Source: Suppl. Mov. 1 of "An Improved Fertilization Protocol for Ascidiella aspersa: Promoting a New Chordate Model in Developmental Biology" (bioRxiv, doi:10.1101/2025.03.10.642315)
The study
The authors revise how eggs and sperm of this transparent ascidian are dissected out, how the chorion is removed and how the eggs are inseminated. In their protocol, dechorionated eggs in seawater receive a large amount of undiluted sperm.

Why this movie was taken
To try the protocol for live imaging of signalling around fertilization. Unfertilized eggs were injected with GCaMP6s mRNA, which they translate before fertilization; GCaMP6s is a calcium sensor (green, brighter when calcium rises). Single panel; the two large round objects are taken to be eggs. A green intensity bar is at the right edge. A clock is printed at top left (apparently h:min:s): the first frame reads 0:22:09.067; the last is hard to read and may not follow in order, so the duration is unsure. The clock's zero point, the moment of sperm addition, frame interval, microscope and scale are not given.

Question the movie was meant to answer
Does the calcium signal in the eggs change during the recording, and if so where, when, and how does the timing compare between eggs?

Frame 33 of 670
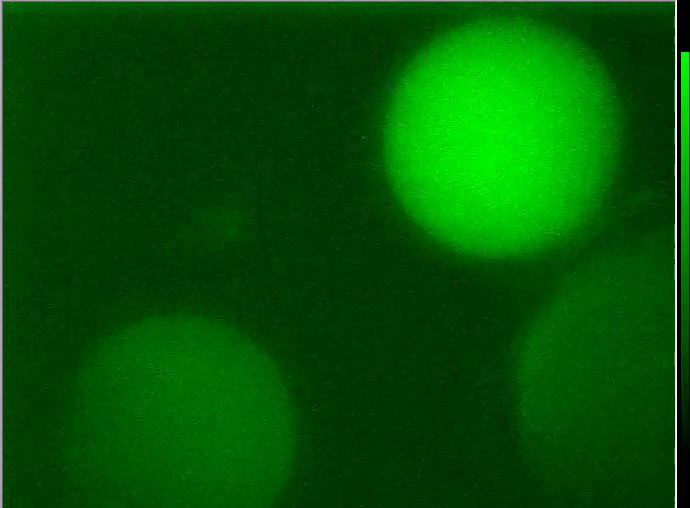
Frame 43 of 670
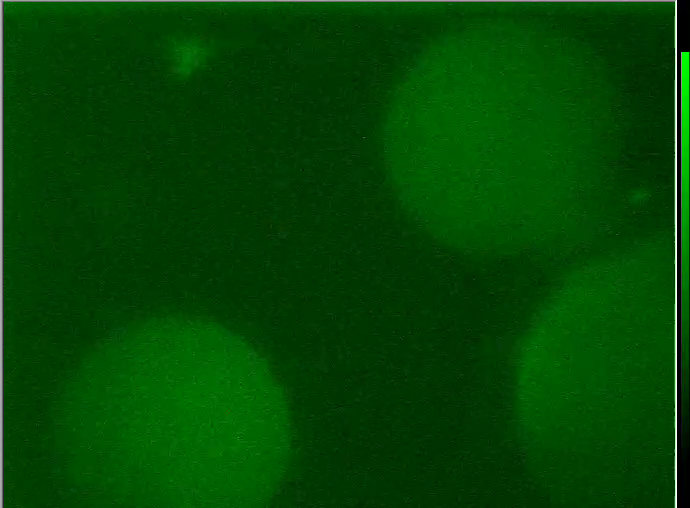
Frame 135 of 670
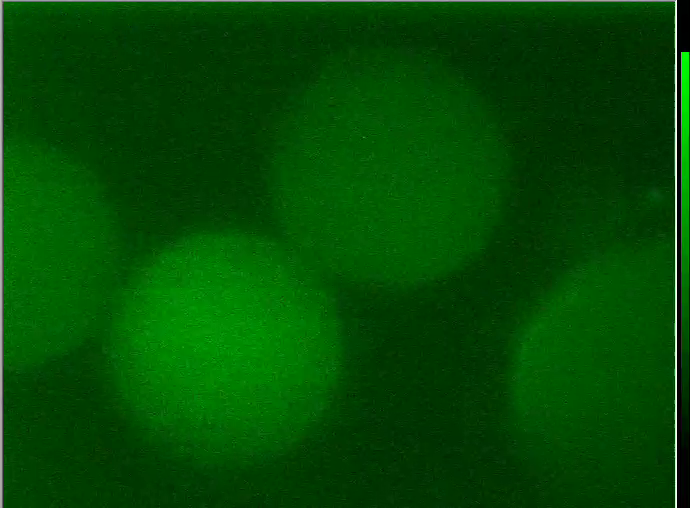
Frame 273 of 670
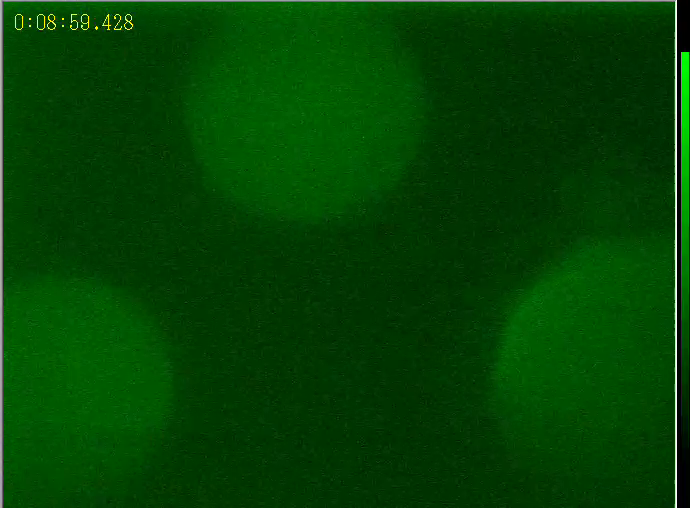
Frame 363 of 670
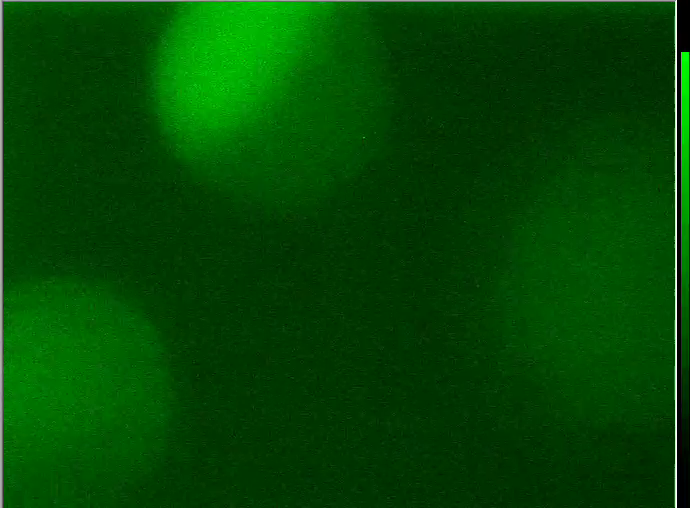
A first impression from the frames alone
A calcium patch circulates around the egg instead of crossing it once and clearing. From about 6:24 to 7:09 a bright patch moves about two thirds of a turn around the cell without the egg returning to baseline (notes). Frame 210 catches it confined to one flank, and the kymograph shows a slanted, prolonged band here where other releases are nearly vertical. Re-entrant or spiral calcium waves are known in large cells such as frog oocytes. In a fertilizing ascidian egg, where calcium is usually described as discrete waves, a rotating wave would be a distinct regime and could keep the cortex in changing states. Re-entry is inference; a moving pacemaker or a rolling egg could mimic part of it.

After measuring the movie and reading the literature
A calcium wave circles once inside a sea-squirt egg
In one of the two sea-squirt eggs followed after sperm were added, one calcium release did not simply cross and fade but turned about a point and re-lit part of the egg it had already left, then died after about one turn.

The cause of this pattern is untested: there is no rolling landmark, no view of the hidden half, no perturbation and only one event. What follows is about one release in one egg, 1 of 11 releases whose whole rim could be seen.

After insemination, egg A gives a train of calcium releases, commonly 35-45 s apart. A typical one starts on one flank, fills the egg, withdraws to one side and disappears. One release breaks this rule.

At frame 194 calcium rises at the lower left and spreads both ways, filling the visible disc by about frame 200. The left clears at 202 and the bottom at 204, but the right stays high until about 213. The edge of this lasting patch then moves into the cleared side: upper left at 208-211, left at 213, lower left at 215, bottom at 217.5, ending by 223. It advances 16-18 degrees per frame, about 8 degrees per second. The patch makes about two thirds of a turn and 64% of the disc is activated twice without the egg going quiet. The observation is confirmed.

Is it re-entry? Switch-off and re-activation times fan out from one point near the egg centre, as for a wave pivoting on its broken end. The phase around the rim winds once for 5-7 decoded frames in a row, depending on the delay used; the ten other fully visible episodes never exceed one frame. I also overlapped pairs of ordinary releases at random orientations: none of 24,000 simulated pairs gave a run of five. I put about 65% on a one-turn re-entrant wave.

Several measurements speak against it. The second pass starts about 18 frames after the first, the egg's usual interval, so it may be the next scheduled release shaped by the lingering patch. The bottom brightens faintly before the front arrives, and at the lowest threshold the order breaks down there. The front stops at the lower right, which had rested longest. A travelling source at about 10 um/s would look the same. Rolling is unlikely, since earlier shading turned only about 3 degrees per frame in the opposite sense, but a slow turn during the event cannot be excluded.

The paper shows the movie only as calcium waves in several eggs; none of its four figures shows calcium. The group's earlier paper reports oscillations in this species, with no rotation in the passages read. Spiral calcium waves in frog oocytes are recalled, unopened. This is probably a new case of a known kind, worth faster 3D recording.

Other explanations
1) Next regular release, influenced by the lingering patch, about 18%. For: the 18-frame interval, varied release sites, the early bump at the bottom. Against: onset at the patch edge with a one-way 150-degree sweep; independent-release simulations give 0 of 24,000. The simulation does not cover a release that interacts with the patch.
2) Moving pacemaker or IP3 source, about 14%. Predicts the same kymograph at 8 deg/s (about 10 um/s along the rim, fast for cortical transport: inference). Not tested and not excluded.
3) Egg rolling, about 2%. Baseline shading drifts 292 to 160 deg over frames 127-173, about -3 deg/frame, slower and opposite in sense, and rolling cannot make a first pass that spreads both ways. Against my reading: shading and texture across the event suggest a net turn of about +140 or -220 deg (weak, ambiguous), and in-event texture peaks at longer lags move about 13-14 deg/frame, probably the wave edge itself. So a slow turn during the event is not excluded.
4) Focus, saturation, splice or bleed from egg B, under 1%: A is about 1-1.9 x baseline and tracked smoothly. Compression may smooth frames but would not make an ordered sweep (inference).
5) A wave travelling through the hidden half and re-emerging: compatible with re-entry or with rival 1; not separable in one plane.

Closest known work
Nearest opened: PMC8718802, same group, species and GCaMP6s mRNA method; reports two series of calcium oscillations at fertilization (Suppl. Fig. S3 and Movie S3, which I could not view). Same: trains of releases. Left as new: one release whose path rotates and re-lights cleared territory; the passages I read describe no spatial path.
Opened at keywords only: PMC4227238 (ascidian oscillations cited, frog egg single wave about 10 um/s, no match for spiral); PMC4400597 (cites wave-like oscillations in ascidians, no spiral); PMC3227640 (no match); PMC7760350 (cites repetitive meiotic waves only).
From memory, not opened: spiral calcium waves in Xenopus oocytes (Lechleiter and colleagues, early 1990s); three calcium wave pacemakers in ascidian eggs (Dumollard and Sardet 2001); McDougall and Sardet 1995. These are leads that would make re-entry a known kind and varied start sites expected.

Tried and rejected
Egg B tracking failed from a wrong seed (fixed). Fine texture as an intrinsic landmark: weak, ambiguous, contaminated by the wave edge; not usable either way. Second rotor: winding elsewhere occurs only in isolated frames that depend on the delay (A 253, 259, 261, 373, 377, 379, 417, 423; B 119, 171, 173), never above a run of 1 in fully visible episodes. A 361-385 as a second re-entry: splits at a higher threshold and restarts at another site, and is partly out of view. B 201-223 and 277-295: a new release as the old patch fades, not testable because the rim is cut off. My earlier '1 of about 25' overstated what could be tested; it is 1 of 11.

